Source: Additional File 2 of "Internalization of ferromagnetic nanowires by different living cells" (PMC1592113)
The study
The authors add electrodeposited nickel nanowires (nominally 20 µm long, 200 nm in diameter) to three cultured cell types, adherent or in suspension, and test what the wires do in the cells and whether magnetic fields can be used to separate, orient or manipulate the cells.

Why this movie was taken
It belongs to the magnetic manipulation experiments on primary marrow stromal cells in suspension, in culture medium at physiological conditions. The cells come from adult rat according to the methods (the discussion says mouse). It is a single greyscale transmitted-light view with no fluorescent marker; the exact contrast mode is not stated for this file. The 25 frames cover about 1 hour; no clock is printed, and the frame interval and the direction, strength and timing of the field are not given. The printed scale bar reads 5 µm, but its calibration is uncertain given the stated wire length.

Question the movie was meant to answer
How do suspended cells and nickel nanowires move and relate to one another over time under magnetic manipulation?

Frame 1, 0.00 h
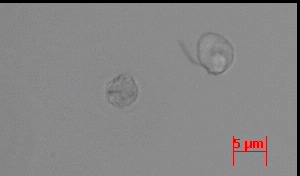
The system is a pair of marrow stromal cells in suspension with nickel nanowires. When adherent cells lose their substrate, actomyosin remodels the cortex and rounds them up (PMC10165398); both cells here are rounded and apart. Nickel is ferromagnetic, and a long thin wire is magnetised along its axis, so a uniform field turns it while a field gradient pulls it. A cell can be moved this way only if the wire is held firmly, by membrane adhesion or after uptake. Most other cell types tested take up magnetic nanowires at body temperature (PMC9976993); whether these cells have done so is not shown.

The upper cell has a smooth, slightly elongated outline, and a dark rod, probably a nanowire or short bundle, projects from its edge, so it appears to be attached there, although overlap in projection is possible. The pale rounded region beside its margin may be a large vacuole or a bleb seen face-on. The lower cell is more granular and rougher-edged, and a short dark line within its outline could be a wire inside it, on its surface, or a membrane fold.

The printed bar makes the cells only about 4.5–6 µm across. The visible rod is about as long as the bar, so if it is a whole 20 µm wire the cells are nearer 20 µm, more plausible for stromal cells. One frame cannot show any response to the field.

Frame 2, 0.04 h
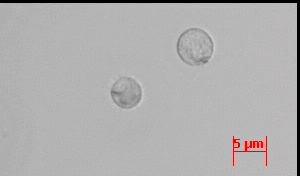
The upper cell has probably turned as well as shifted toward its neighbour, reducing the centre-to-centre distance by about half a cell diameter. Its projecting rod is no longer visible in the earlier position. A dark spot now sits further around the margin, with a faint streak extending toward the lower cell's side. If these are the same attached wire, now tilted out of focus, the wire and cell turned together, as expected when magnetic torque passes through a firm attachment. Detachment of the wire, or passive tumbling in moving medium, remains possible.

The lower cell moves only slightly toward the upper one, and its dark line stays at the same margin in nearly the same orientation. Unequal, opposing shifts argue against uniform drift alone; attraction between wires is one candidate, but the field is unknown.

Both outlines now look rounder, partly because focus changed. The upper cell's pale region is gone, through rotation or retraction of a bleb, so a large vacuole is less certain.

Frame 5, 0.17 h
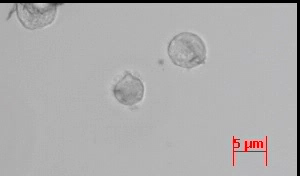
A third rounded cell moves into view with dark rods at its upper margin, at least one projecting well beyond the membrane, so it probably carries a cluster of nickel wires. It comes in quickly, then slows once about half in view, still creeping toward the pair. Magnetic pull on its wires, or attraction between wires, could draw it in; flow could too. As it enters, the upper cell moves the opposite way and the lower cell hardly moves, which argues against uniform drift.

The upper cell moves about 0.3 of its diameter toward its neighbour by 0.08 h, then stalls. Its dark structure stays at the margin, now a small external point continuous with an inward line, which favours a wire held in or on the cell and weakens detachment. The faint streak noted earlier has vanished and was probably not that wire.

The lower cell grows a fuzzy fringe, then a pointed peak, while its dark line holds its place, so rotation alone does not explain this. Cortical actin protrusion or blebbing is likely, though a wire tenting the membrane is possible.

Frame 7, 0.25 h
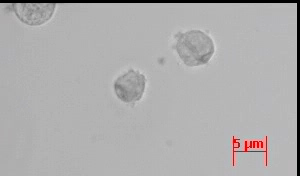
The upper cell's surface has become active, much as the lower cell's did earlier. Its smooth margin first sprouts fine spikes, most of them facing away from its dark marginal structure, which are then replaced by short, knobby projections. That structure stays on the same side, so rotation alone does not explain the change. Actin-driven filopodia giving way to blebs or ruffles are likely; marrow stromal cells normally adhere, so this could be early probing of a surface, though a focus shift may exaggerate it and some spikes could be wires.

The lower cell's single peak becomes several small knobs, which favours cortical activity over one wire tenting the membrane.

The upper cell shifts away from its neighbour by about a quarter of its diameter, mostly early, then nearly stops. The third cell also backs off slightly, its projecting rod now blurred, probably tilted out of focus. Its earlier creep toward the pair has therefore not continued, weakening the case for steady attraction between wires.

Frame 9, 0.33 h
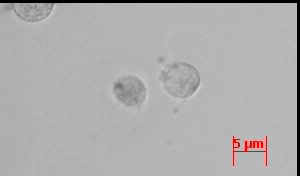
The upper cell makes an abrupt, selective move: after nearly standing still, it travels about 0.9 of a cell diameter and ends beside its neighbour, leaving a gap of roughly half a diameter. Its path runs about 45° off the line between the two cells, so attraction between their wires would not by itself explain the direction. The other two cells shift only slightly, and in different directions, and a speck of debris close by stays put, so uniform flow or stage drift cannot explain the move. The cell's marginal dark structure and opposite knobs largely keep their sides, so it slid with little rotation, more like a pull than a torque. Magnetic force on an attached wire is plausible, but a local current or release from a weak contact could do the same. The faint disc where it was is probably image persistence, not a remnant.

A thin thread now runs from the cell's leading side to a dark speck, possibly a wire, a membrane tether or caught debris.

The lower cell has probably rolled: its dark line becomes a compact spot further around the margin, perhaps a wire tilted toward end-on, while its knobs shift from the top toward the opposite lower side.

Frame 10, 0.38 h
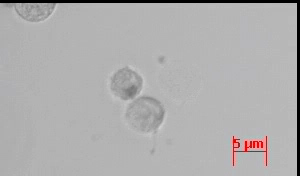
The larger cell makes a second, bigger jump of about 1.4 diameters, again obliquely, swinging in to abut the far side of its neighbour, though adhesion is not shown. The third cell and the debris speck hardly move, so the force again acts selectively; a magnetic pull on attached nickel is plausible, a local current less so. The smaller cell shifts about a quarter of its diameter directly away from the newcomer, as if pushed on arrival; mutual attraction would have drawn it the other way.

The thread and its end speck travel with the cell, so they are attached rather than chance overlap. The thread looks longer and points partly ahead of the motion; a limp tether would trail, unless it has swung since. A wire or wire-tipped tether being pulled is possible.

The smaller cell has apparently rolled by something short of half a turn: its dark spot, now a broader patch, lies beside the contact. Attraction between wires could turn it this way, but the cell's recoil makes a mechanical nudge at least as likely.

The larger cell's knobs have disappeared, through retraction or rotation out of view.

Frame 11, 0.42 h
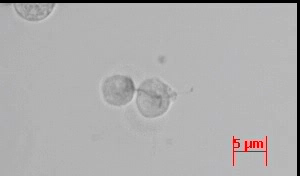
The two touching cells now swing together about their shared centre, turning by roughly 45° with almost no net travel, while the third cell barely moves. This looks like torque on the pair rather than another pull. A magnetic field turning attached nickel would explain it, though a local eddy remains possible.

A dark line now crosses the narrow gap and runs into the larger cell's outline, ending in a sharp bend. It is probably nickel linking the two cells, with the bend perhaps two wires meeting, since one stiff wire should stay straight; a membrane tether or fold is an alternative. The smaller cell's dark margin still faces its neighbour. Together these revive attraction between wires, which the previous note rated as weakened.

The larger cell's thread turns by about 90°, so that cell probably also rolled against its partner, unless the thread swung. Knobs reappear at the thread's base, so their earlier loss may have been rotation out of view, though new blebbing is possible. The smaller cell looks smoother.

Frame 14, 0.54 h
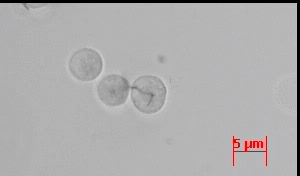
The pair now behaves as one mechanically linked unit, while other cells come and go around it. The two cells rock by about 15–20° and partly back, drift together by only about an eighth of a diameter, and the dark line still spans their gap. Its limbs change angle, then settle into a sharp bend, which fits jointed nickel wires better than a single rigid one, though tilt or a flexible tether could look similar.

A smooth cell with no visible wire edges into the far side of the field at 0.46 h, and by 0.50 h a cell there lies nearly two diameters further along. At 0.54 h a smooth cell sits beside the smaller cell, with no adhesion demonstrated. If it is the same one, it has crossed more than six diameters in one interval. Either way, it has moved far without evident nickel while the pair hardly travelled, so local currents or hidden wires must be considered and the magnetic reading of the earlier jumps weakens.

The third cell, by contrast, leaves almost completely. A dark rod on its receding edge suggests it has rolled.

The larger cell's thread is sharp at 0.50 h, and the margin is drawn out to a point at its base, as if the thread pulls on the membrane. By 0.54 h the margin is round and the knobs are gone. The thread and speck have faded to a faint trace, so tilt out of focus is more likely than detachment.

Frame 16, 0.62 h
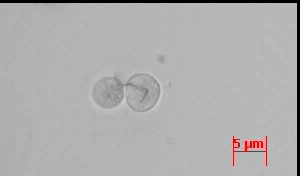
The linked pair stays coupled while its wire-free companion leaves abruptly and the third cell finishes leaving. The smooth cell is gone, leaving only a brief ghost from image persistence, so it had not formed a bond strong enough to hold it or drag the pair along. This strengthens the case for currents or an unseen contact moving cells without nickel, although a current would have to be local, or the pair better held, perhaps by settling or by its wires.

The pair swings by less than 10°, mainly through the larger cell, then drifts about a sixth of a diameter, and its facing margins come almost into contact. The bent line moves with it and stays near a right angle, favouring a stiff kinked wire or a firmly locked wire junction over a slack membrane tether.

The smaller cell's dark marginal patch now resolves into a rod meeting the link and projecting past its shoulder, so several wires probably form a chain, perhaps joined by magnetic attraction. Its central spot shifts and granules appear near the contact, suggesting slight rolling, although focus may contribute.

A small speck reappears just beyond the larger cell's far margin, where the thread's tip was, so the thread is probably still attached but out of focus.

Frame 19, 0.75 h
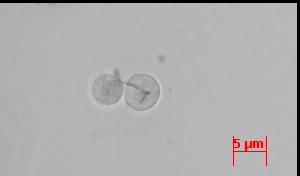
The linked pair rocks but stays joined, so the junction holds like a mechanical coupling. The larger cell swings about 10° around its partner, then both cells largely recover their position, ending with only about a 5° tilt. A brief torque or current followed by partial return would fit; the field timing is unknown, and no sustained pull is evident.

The smaller cell's shoulder rod swings more upright, by roughly 30°, and stays there as the pair swings back. It therefore pivots at the junction or turns with a rolling cell. Its blurred tip suggests it also tilts out of focus. The cell's granules and central spot change too, favouring some rolling.

Inside the larger cell's outline, the link meets the second limb at nearly the same steep angle, but a short tip now projects past their meeting point. This favours two overlapping wires over the single kinked wire suggested earlier. The slightly curved link could be several wires end to end or a membrane-covered bundle. Whether any lie inside the cell remains unresolved.

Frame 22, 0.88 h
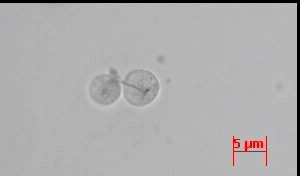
The linked pair keeps hinging at its wire junctions without separating. The cells' shared axis turns by only about 7°, mainly because the larger cell moves up alongside its partner by roughly an eighth of its diameter; this is mostly over by 0.83 h, and little net travel follows. A weak torque or local current would be enough, and no sustained magnetic pull is evident.

The bridge briefly meets the larger cell lower on its margin and bends at the gap, with a fine line extending across the smaller cell's outline, then largely straightens. A hinged wire chain explains this better than one rigid rod, though a membrane-covered flexible link remains possible. Inside the larger cell's outline, the dark tip swings out of line with the bridge and now lies closer to the second limb's direction, so I would reassign it to that wire, crossing the bridge's end.

The smaller cell's shoulder rod shortens to a blunt blob, probably tilting toward end-on. Both cells stay round, with no visible spreading or injury, though viability is untested.

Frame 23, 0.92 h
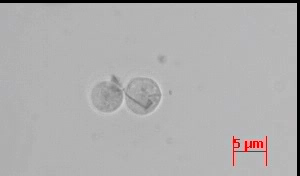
The wire chain turns within the pair while the cells stay joined. The bridge swings about 20° steeper around the gap, yet the axis between the cells barely changes, so torque reached the nickel, or the larger cell rolled, without swinging the pair. The bridge looks straight and runs nearly in line with the smaller cell's shoulder rod, which has sharpened into a wedge. A field aligning wires end to end would do this, though rolling or tilt could too, and the field is unknown.

The pair also shifts together by about a quarter of a diameter, while a larger debris speck nearby stays put, so this is not stage drift. The small speck beyond the larger cell's far margin moves the same way, slightly farther, and keeps close beside that cell as it has since 0.62 h, so it is probably held by the thin thread rather than drifting freely. A magnetic pull or a local current could move the whole assembly.

The larger cell's second limb becomes a broad block folding back from the bridge's end, which favours several bundled wires. A fine new line reaches its far margin at a slight point facing the small speck, and is probably the base of that thread tugging on the membrane, though a fold is possible. Both cells otherwise remain rounded, with no sign of rupture.

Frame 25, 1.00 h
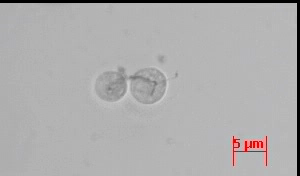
The linked pair rolls and rocks but stays coupled, so its nickel junction transmits motion without letting go. The shared axis swings about 15° by 0.96 h, with the smaller cell making the larger movement. It then swings back to the original axis as the larger cell moves by about a third of its diameter and the smaller cell much less, so the two take turns as pivot. The bridge is now flatter by roughly 20° overall, and by more near the gap, and the second limb has flipped to its other side, so the larger cell has probably rolled about the bridge, unless the limb swung on a hinge. The bridge's gentle arch suggests several joined wires. The shoulder wedge blurs into a blob, as if tilting end-on.

The fine thread comes back into focus by 0.96 h, joining the nearby speck to the larger cell, and at 1.00 h seems to continue inward to the bridge's end. This supports the tether, and its steady place on the cell's far side makes it probably the thread first seen at 0.33 h. The thread and the bridge may belong to one chain of wires.

Magnetic torque or a local current could drive this; the unknown field leaves that unresolved. Both cells remain round and intact.

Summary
Rounded marrow stromal cells in suspension acquire mechanical handles when nickel wires attach: torque or pull on the nickel, or attraction between wires, can pass to the cell. At 0.00 h two cells lie apart, one with a projecting rod. By 0.17 h a third, wire-bearing cell has entered and the smaller original cell shows a fringe and a peak; at 0.21–0.25 h the larger one grows spikes, then knobs, probably cortical activity. At 0.33 and 0.38 h the larger cell makes two abrupt, oblique jumps of about 0.9 and 1.4 diameters and comes to rest against its neighbour, which shifts back by about a quarter of its own diameter. At 0.42 h the pair swings by about 45° with a dark bridge, probably nickel, across the gap. The pair stays coupled to 1.00 h, rocking and rolling with little net travel while the bridge changes angle. The third cell leaves, and a smooth cell with no visible wire comes and goes around 0.54–0.62 h. Both linked cells stay round, with no visible rupture or spreading; viability was not tested.

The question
The movie answers this partly. It shows separate cells becoming a lasting, wire-bridged pair: compare 0.00 and 0.25 h with 0.42, 0.75 and 1.00 h. From 0.42 h, cells and wires move together, so the nickel is probably held firmly enough to transmit motion, and its changing angles suggest a hinged chain. The jumps at 0.33 and 0.38 h were selective, and debris nearby stayed put, which excludes uniform drift and stage movement. The movie does not show that magnetism caused them: field timing and direction are unknown, the jumps did not run straight toward the other cell's wires, and a cell without visible nickel also moved quickly. Cells with no obvious wire also appear and vanish between frames in the paper's heating movie, whose legend mentions no field, though its frames are about half an hour apart; local currents therefore remain possible. The movie cannot show whether the wires are internal or only attached, or establish absolute sizes or speeds.

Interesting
The cells lose their spikes and knobs and look smoother once coupled, the smaller by 0.42–0.46 h and the larger by 0.54 h. This could mean that transient blebbing or actin protrusion subsides; confidence is low to moderate, because rolling and focus also hide surface features. Imaging labelled actin and membrane in three dimensions, with and without wires or actin inhibitors, would test it.

The pair keeps round facing margins for more than half an hour. The gap nearly closes around 0.62–0.75 h and then reopens to about a tenth of a diameter, without visible flattening. The nickel may hold the cells together without adhesion between their membranes, which would usually flatten the contact. I am moderately confident about the gap, less about its cause, since cells at different heights could look the same. Cadherin labelling, calcium removal and cutting or demagnetising the bridge would help.

A fine thread tipped with a speck appears on the larger cell at 0.33 h and is sharp at 0.50 h, when it draws the margin to a point. It then fades, but the speck can be found beside the same cell in most later frames, and the thread is clear again at 0.96–1.00 h. It is probably one lasting attachment that tilts in and out of focus: a membrane tether pulled by a wire fragment, a thin wire or debris. Confidence that it is attached is fairly high; its identity is uncertain. Membrane dye with reflection imaging of nickel, followed by electron microscopy, would distinguish these.

